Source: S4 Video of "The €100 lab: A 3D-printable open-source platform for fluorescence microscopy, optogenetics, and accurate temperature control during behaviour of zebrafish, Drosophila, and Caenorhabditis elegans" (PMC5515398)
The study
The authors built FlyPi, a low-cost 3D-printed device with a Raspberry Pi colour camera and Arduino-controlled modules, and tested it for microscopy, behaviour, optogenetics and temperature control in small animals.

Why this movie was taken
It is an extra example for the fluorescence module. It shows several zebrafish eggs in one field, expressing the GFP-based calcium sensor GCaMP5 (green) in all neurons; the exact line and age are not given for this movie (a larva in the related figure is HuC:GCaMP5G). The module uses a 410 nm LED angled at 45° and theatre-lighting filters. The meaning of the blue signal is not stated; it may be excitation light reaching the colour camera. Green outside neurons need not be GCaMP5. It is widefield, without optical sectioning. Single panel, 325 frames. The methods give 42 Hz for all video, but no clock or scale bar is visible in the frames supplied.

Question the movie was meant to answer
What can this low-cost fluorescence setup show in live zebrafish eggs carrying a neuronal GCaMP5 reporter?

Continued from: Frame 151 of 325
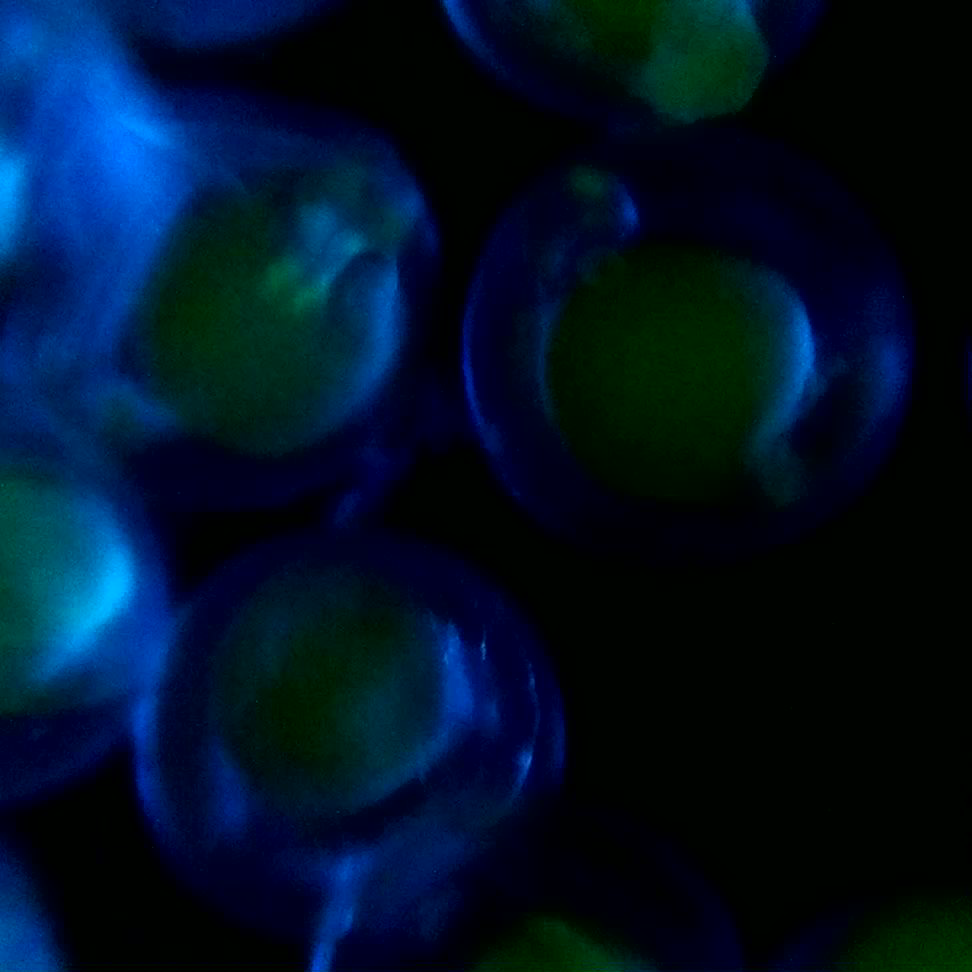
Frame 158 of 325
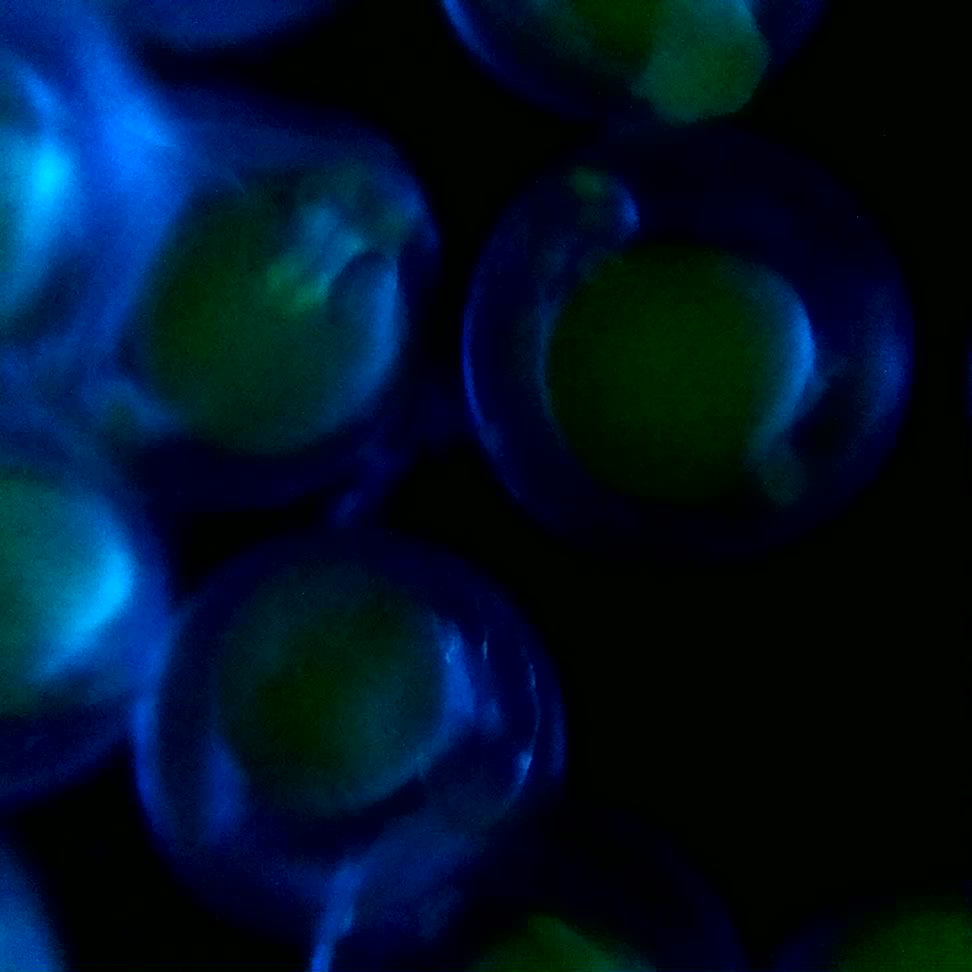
A fifth embryo, mostly cut off beside the first, now makes a quick movement, probably its own spontaneous coil. Its bright yolk or body surface slides toward the first embryo from frame 151 to about frame 156, roughly 0.12 seconds at 42 Hz, then slows, spreading over part of the dark, probably fluid-filled space beside it. That speed suits trunk muscle rolling the body and yolk inside the chorion, but too little of this embryo is visible to identify the bend or its direction.

The surface also brightens, but in the reporter and excitation-like signals together and in step with the movement, which favours tissue turning into the angled light over a neuronal calcium rise.

The first embryo's head, eye-cup-like structure and paired spots stay in place throughout, so at least some of the bright tissue bordering its yolk, whose owner was unclear earlier, probably belongs to this neighbour. The central lower embryo makes only a small settling shift of its yolk, consistent with the end of its coil, and the second remains at rest.

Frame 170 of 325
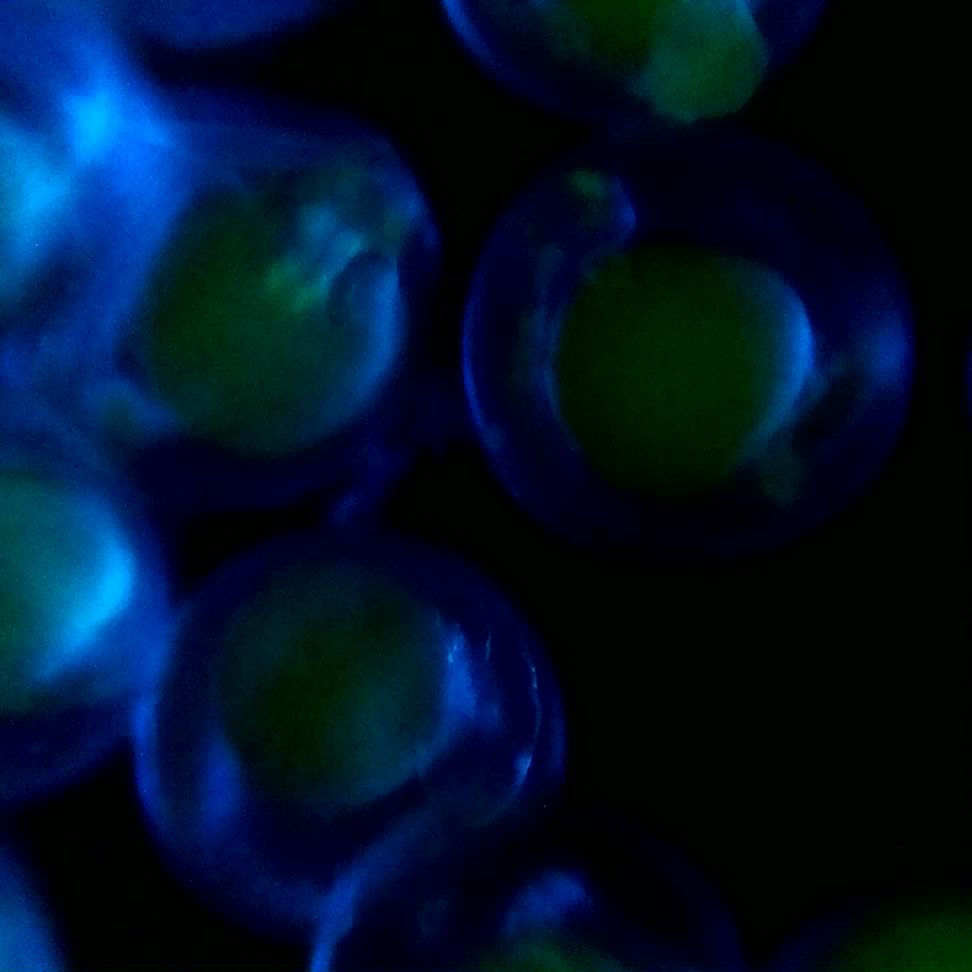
The third embryo, in the egg at the lower border, makes another fast movement, which fits spinal circuits driving trunk muscle in repeated bursts. Its exposed yolk begins to recede around frame 164, and by frame 168 a compact piece of body tissue has swung into its place, within about 0.1 seconds at 42 Hz. The tissue is bright in the excitation-like signal rather than the reporter channel, so it shows no neuronal calcium rise. The central lower embryo's yolk and body stay in place, but the hazy tissue along their shared border thins as the third embryo moves; some of what I assigned to the central embryo there may belong to the third.

The fifth embryo's bright surface withdraws from the first, while another bright area appears beside it, probably relaxation or a further roll. In the second embryo, the yolk draws in slightly from the body band by frame 170, much as at its earlier coil, so another may be starting. The first embryo rests.

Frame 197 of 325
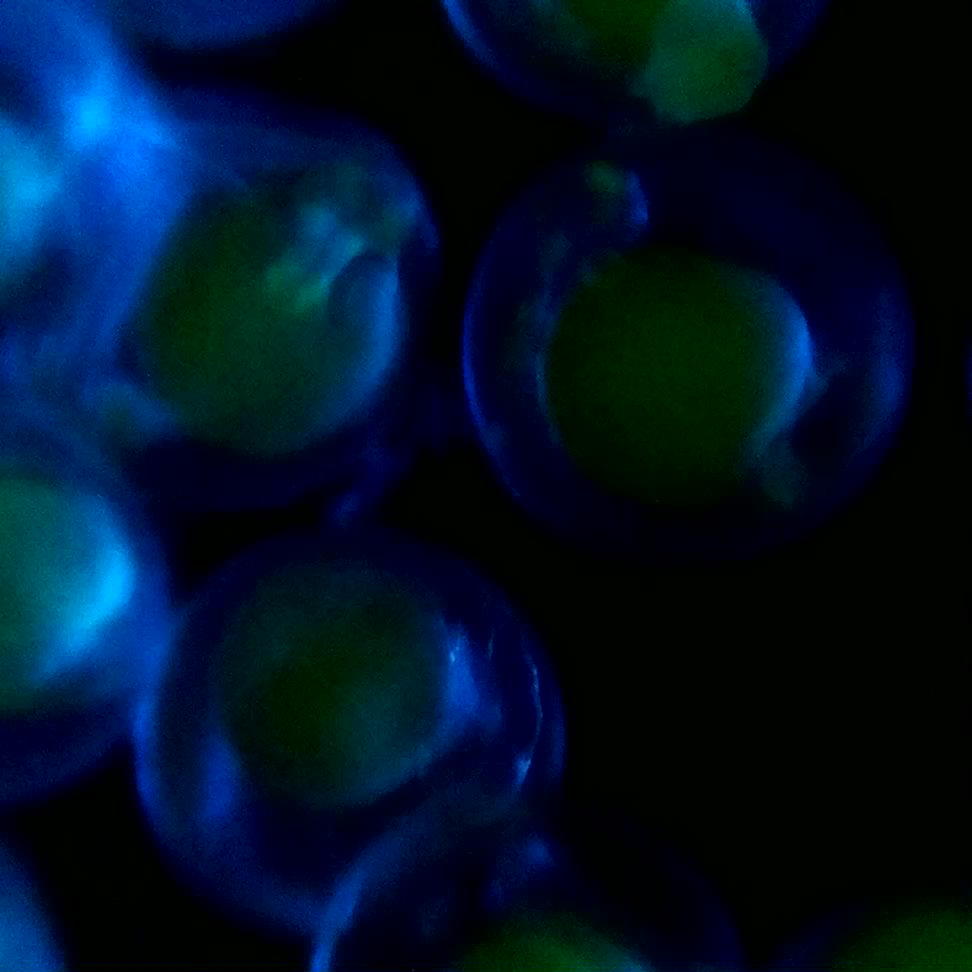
The second embryo completes the small coil I suspected and then relaxes, supporting repeated bursts of spinal drive to its trunk muscle. By frame 175 it reaches almost the same posture as in its first coil: its far-side tissue folds into a loop-like outline between yolk and chorion, then straightens along the chorion by frame 183, about 0.3 seconds from the start at 42 Hz. Its yolk edge recovers more slowly, pressing back toward the body band through frame 193. A quick tissue sweep followed by slow recovery fits contraction, then elastic recoil of body and yolk. The mobile tissue is probably tail, though its tip is not resolved. The rounded end drifts toward the yolk side, and its reporter patch moves with it without a clear brightening.

The third embryo also repeats its first coil. The tissue it swung over its yolk spreads and dims by frame 175, stays near the yolk until about frame 185, then drifts back toward the border by frame 197. The slow return suits muscle relaxation and recoil better than a second fast bend. The first and central embryos rest despite their neighbours' movement.

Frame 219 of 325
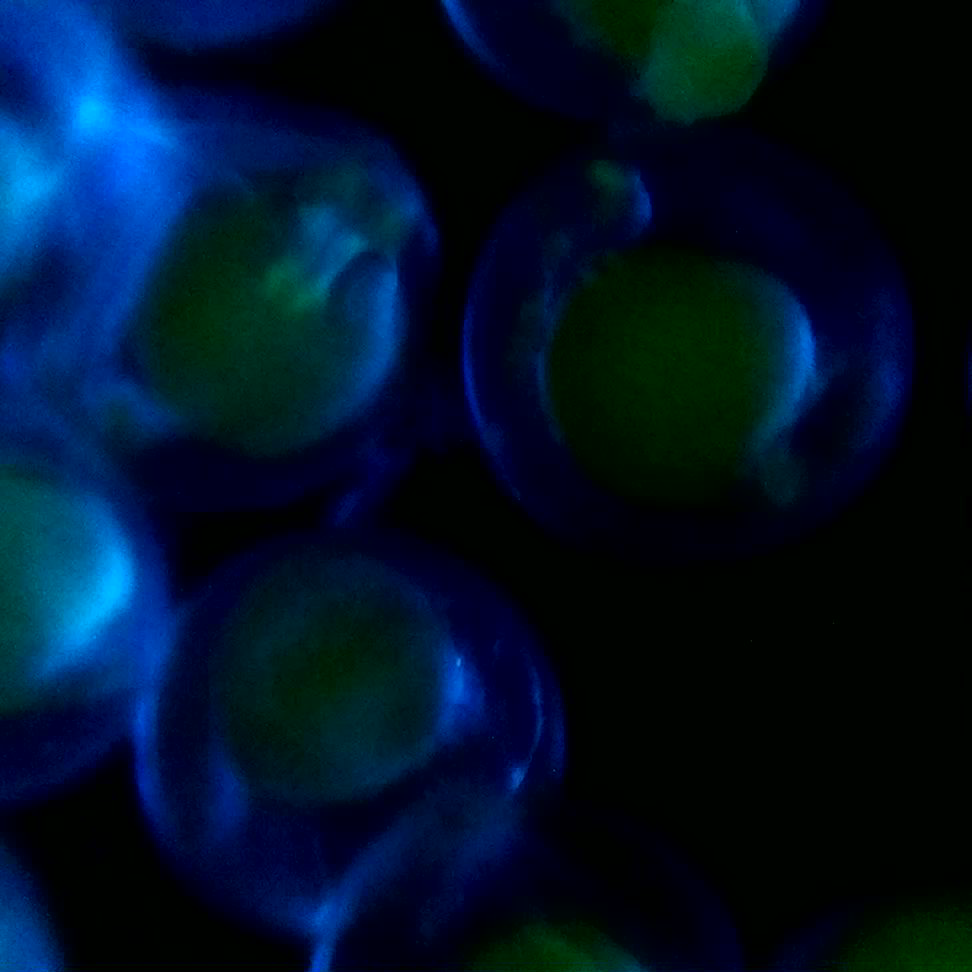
The central lower embryo, at rest since its earlier coil, appears to start another small movement at the very end. Its outline barely changes through frame 215; by frame 219, within about 0.1 seconds at 42 Hz, its yolk looks rounder, the tissue patch beside it narrows, and tissue on the opposite flank fades, while the chorion stays put. A fresh burst of spinal drive to trunk muscle would explain so abrupt a start after rest, but only the onset is visible. The fine bright lines beside the patch also shift or fade, so some may be edges of body or tail fin fold turning in the light rather than marks on the chorion.

The embryo at the upper border starts a quick roll at almost the same moment, from about frame 216, and its surface turns within the chorion by frame 219. Its egg touches the second embryo's, not the central one, and the second stays still, so the near-simultaneous starts may be coincidence; a vibration through the dish is the alternative. The third embryo's hazy tissue drifts back along their shared border through frame 219, supporting my suspicion that this tissue belongs to the third. That gradual contact is a weak candidate trigger for the central embryo.

The first embryo drifts only slightly and the second rests; neither shows a clear GCaMP5 transient.

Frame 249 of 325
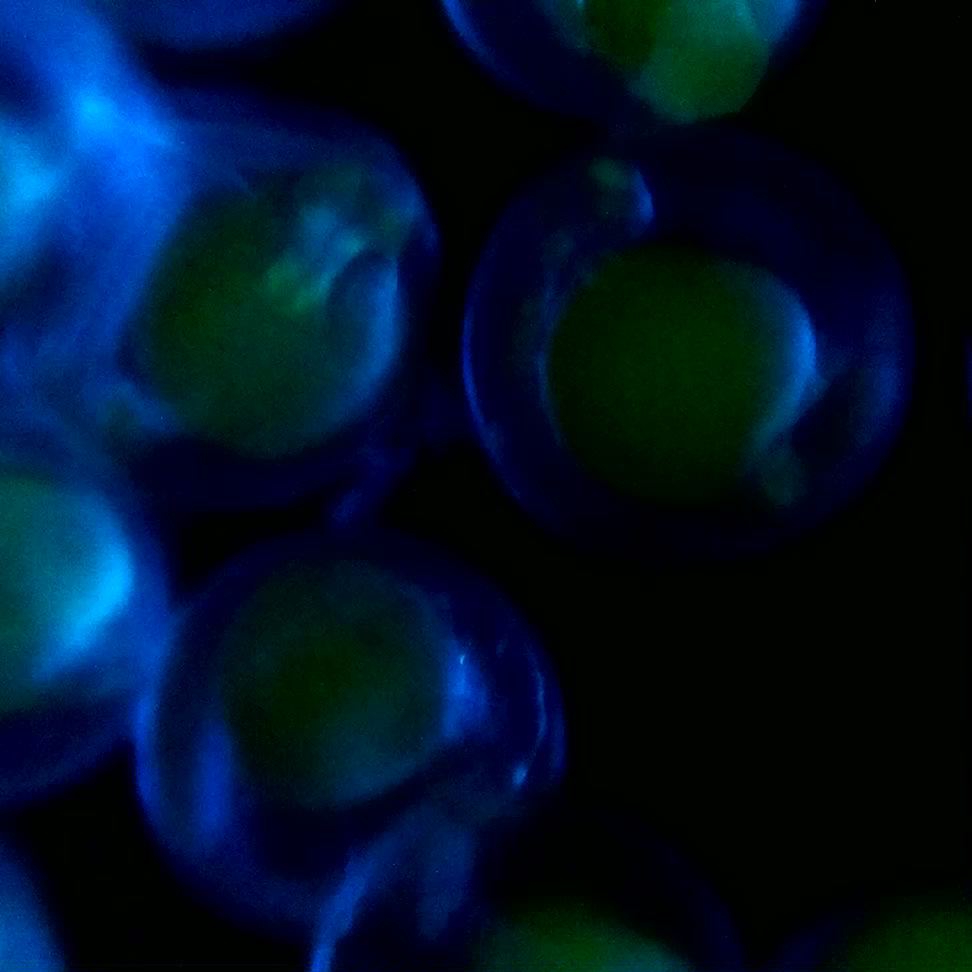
The central lower embryo completes the movement I saw starting, a brief coil that largely reverses. The tissue on its far flank is gone by frame 224, when a hazy mass lies beneath the yolk instead. By frame 234 the mass has left and an elongated band occupies the flank, about 0.36 seconds after frame 219 at 42 Hz. This suggests trunk or tail bending under the yolk as muscle contracts, then swinging back through relaxation, elastic recoil or an opposite bend. The band then sharpens and holds through frame 249, and the yolk regains its slightly tapered lower end. Unlike the earlier coil, this one leaves the body close to its starting pose, so the embryo probably bent without much rolling.

The third embryo moves last: between frames 244 and 249 its hazy border tissue splits into two strands and its yolk becomes more exposed, probably another coil. The moving tissue shows mainly in the excitation-like signal, and the resting first and second embryos show no clear GCaMP5 transient.

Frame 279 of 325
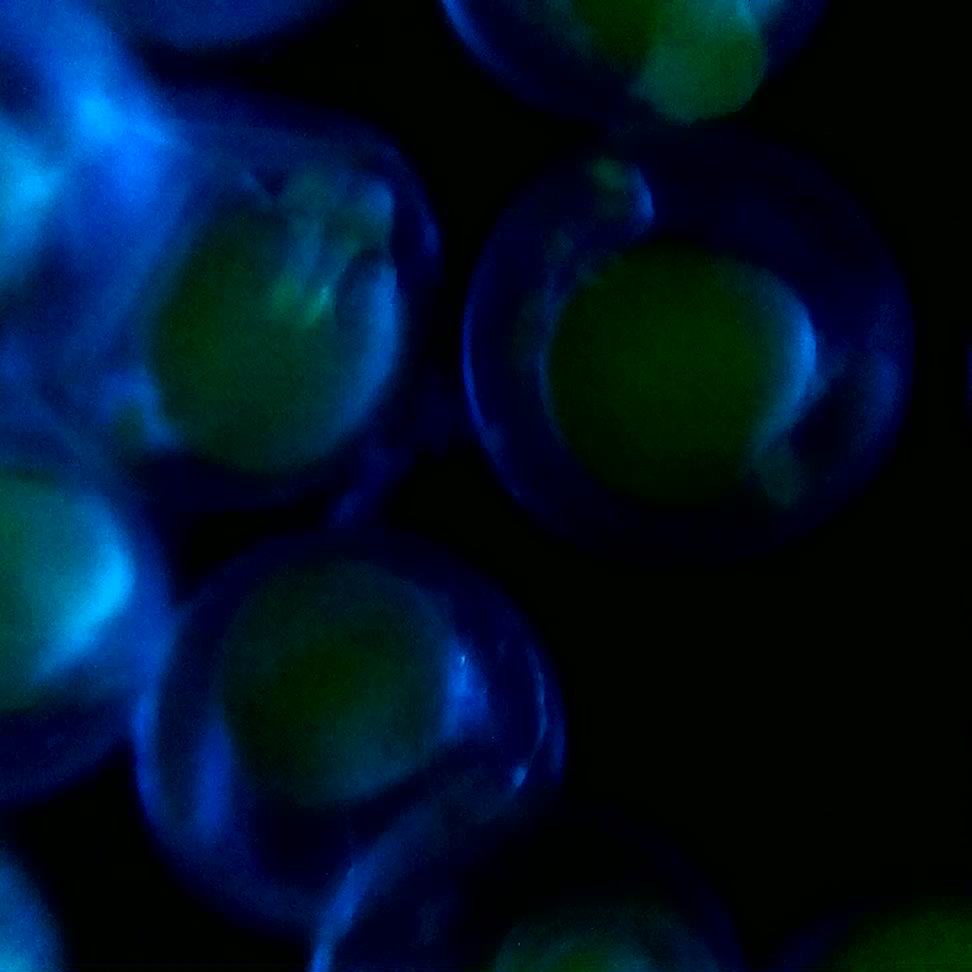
The first embryo starts another coil after more than five seconds of rest (at 42 Hz), showing that its spinal circuit can fire again after a long pause. Its head keeps still through frame 274, then turns by frame 279 and opens a dark gap from the chorion. Its yolk narrows and slides the same way, as expected if contracting trunk muscle turns head and yolk together. The posture at frame 279 almost matches the one early in its first coil, near frame 11, which suggests the same side contracting again. Tissue at the yolk's far side moves with it, strengthening the trunk-or-tail reading, while the bright mass alongside stays put, so that probably belongs to the fifth embryo. One of the paired spots sharpens and brightens during the turn, partly in the excitation-like signal and just as it did in the first coil, which favours changed angle or focus over calcium.

An embryo cut off at the lower corner, beyond the edge egg, also begins a quick movement at about frame 277, though its egg does not touch the first embryo's.

The third embryo continues its movement: one border strand leaves by frame 254, and its yolk gradually becomes dimmer and partly covered. The other strand stays fixed, so it is probably chorion rather than the body tissue I suggested. The second and central embryos rest.

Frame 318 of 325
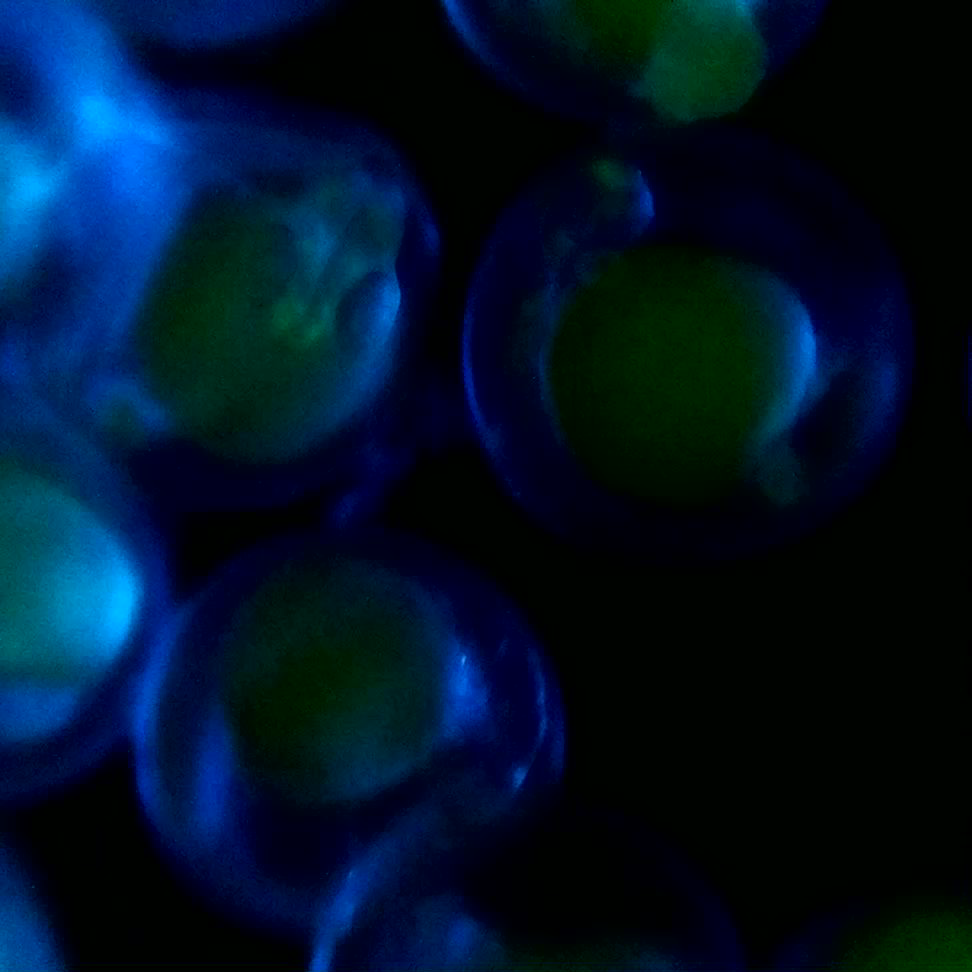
The first embryo carries its coil through and then holds the bend. By about frame 290, roughly a quarter of a second after frame 279 at 42 Hz, it reaches almost exactly the posture it held at frame 24, then creeps only slightly back toward rest by frame 318. Such close repetition suggests the same side of the trunk contracting in the same way. The first hold lasted about 0.2 seconds and ended in a quick reversal; this one lasts more than 0.6 seconds with no reversal, as if only one side had fired. Slow muscle relaxation or elastic recoil could produce the creep. As the head turns, its eye-cup-like outline sharpens and the paired spots dim in both signals, just as in the first coil, tying their change to orientation or focus rather than calcium.

The lower-corner embryo's surface brightens by about frame 283, then shifts back between frames 288 and 293, a probable coil and release. The edge embryo touching both the first and central eggs stays still through frame 315, then turns by frame 318. Its bright surface rounds out and shifts toward the central egg, while a band of tissue, probably trunk or tail, appears beneath the yolk. This fits a new coil. It brightens in both signals, so light angle explains it better than GCaMP5.

The third embryo's yolk largely leaves view by about frame 308, and compact body tissue appears by frame 318, suggesting continued rolling. The second and central embryos rest.

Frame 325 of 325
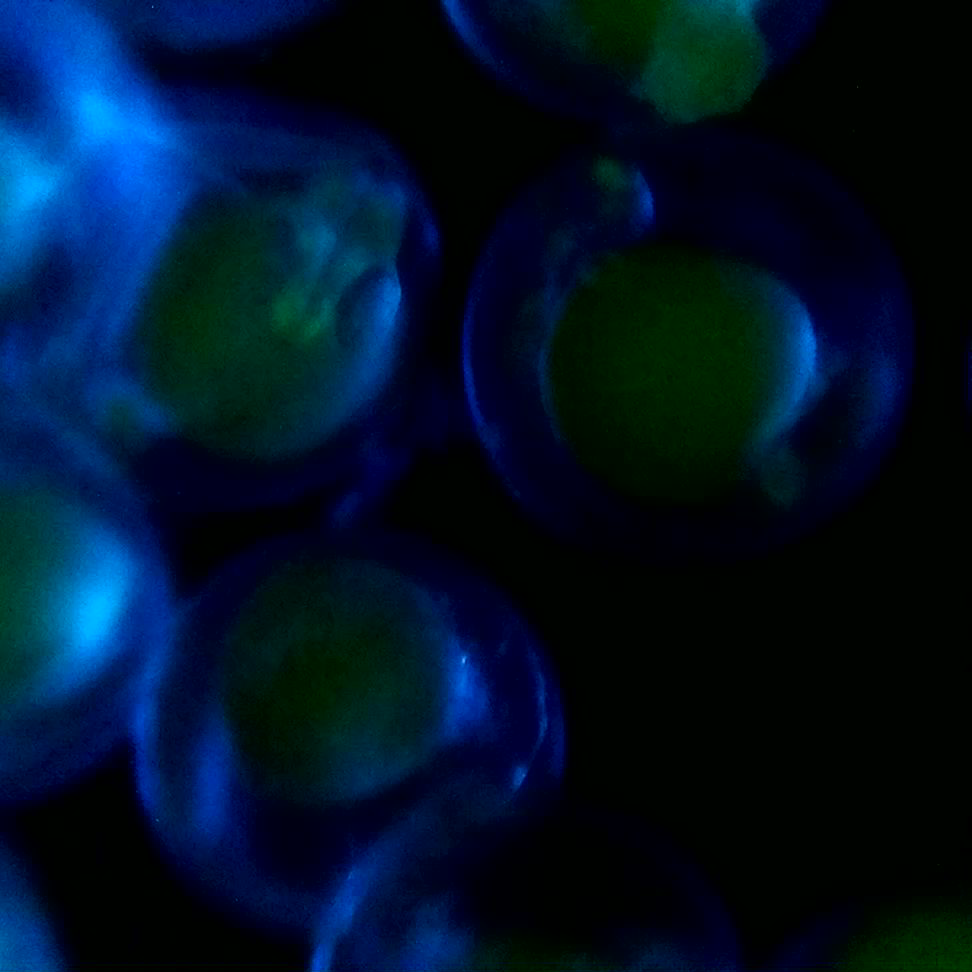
The edge embryo's coil continues with a rapid reversal and then swings back, suggesting successive bends rather than one contraction and relaxation. Its bright surface retreats from the central egg by frame 321, about 0.07 seconds after frame 318 at 42 Hz, nearly pauses through frame 324, then moves outward again by frame 325. The band beneath its yolk merges into the lower margin during the retreat. Alternating left-right spinal drive to trunk muscle could do this, as could recoil of body and yolk after a bend; the trunk is too poorly seen to choose, and the movie stops mid-movement.

The broad reporter-channel glow over its yolk fades as the surface turns, leaving a compact, mainly excitation-like highlight, which again favours light angle over GCaMP5. The first embryo is still bent, unwinding slowly, and the third's newly exposed tissue shifts a little, while the second and central embryos rest; none shows a clear transient. Over the whole movie, this setup reveals probable spontaneous coiling and some likely labelled neuron clusters, but no convincing neuronal calcium signal: the first embryo's paired spots stay within about 2 percent during rest and change mainly when the head turns.

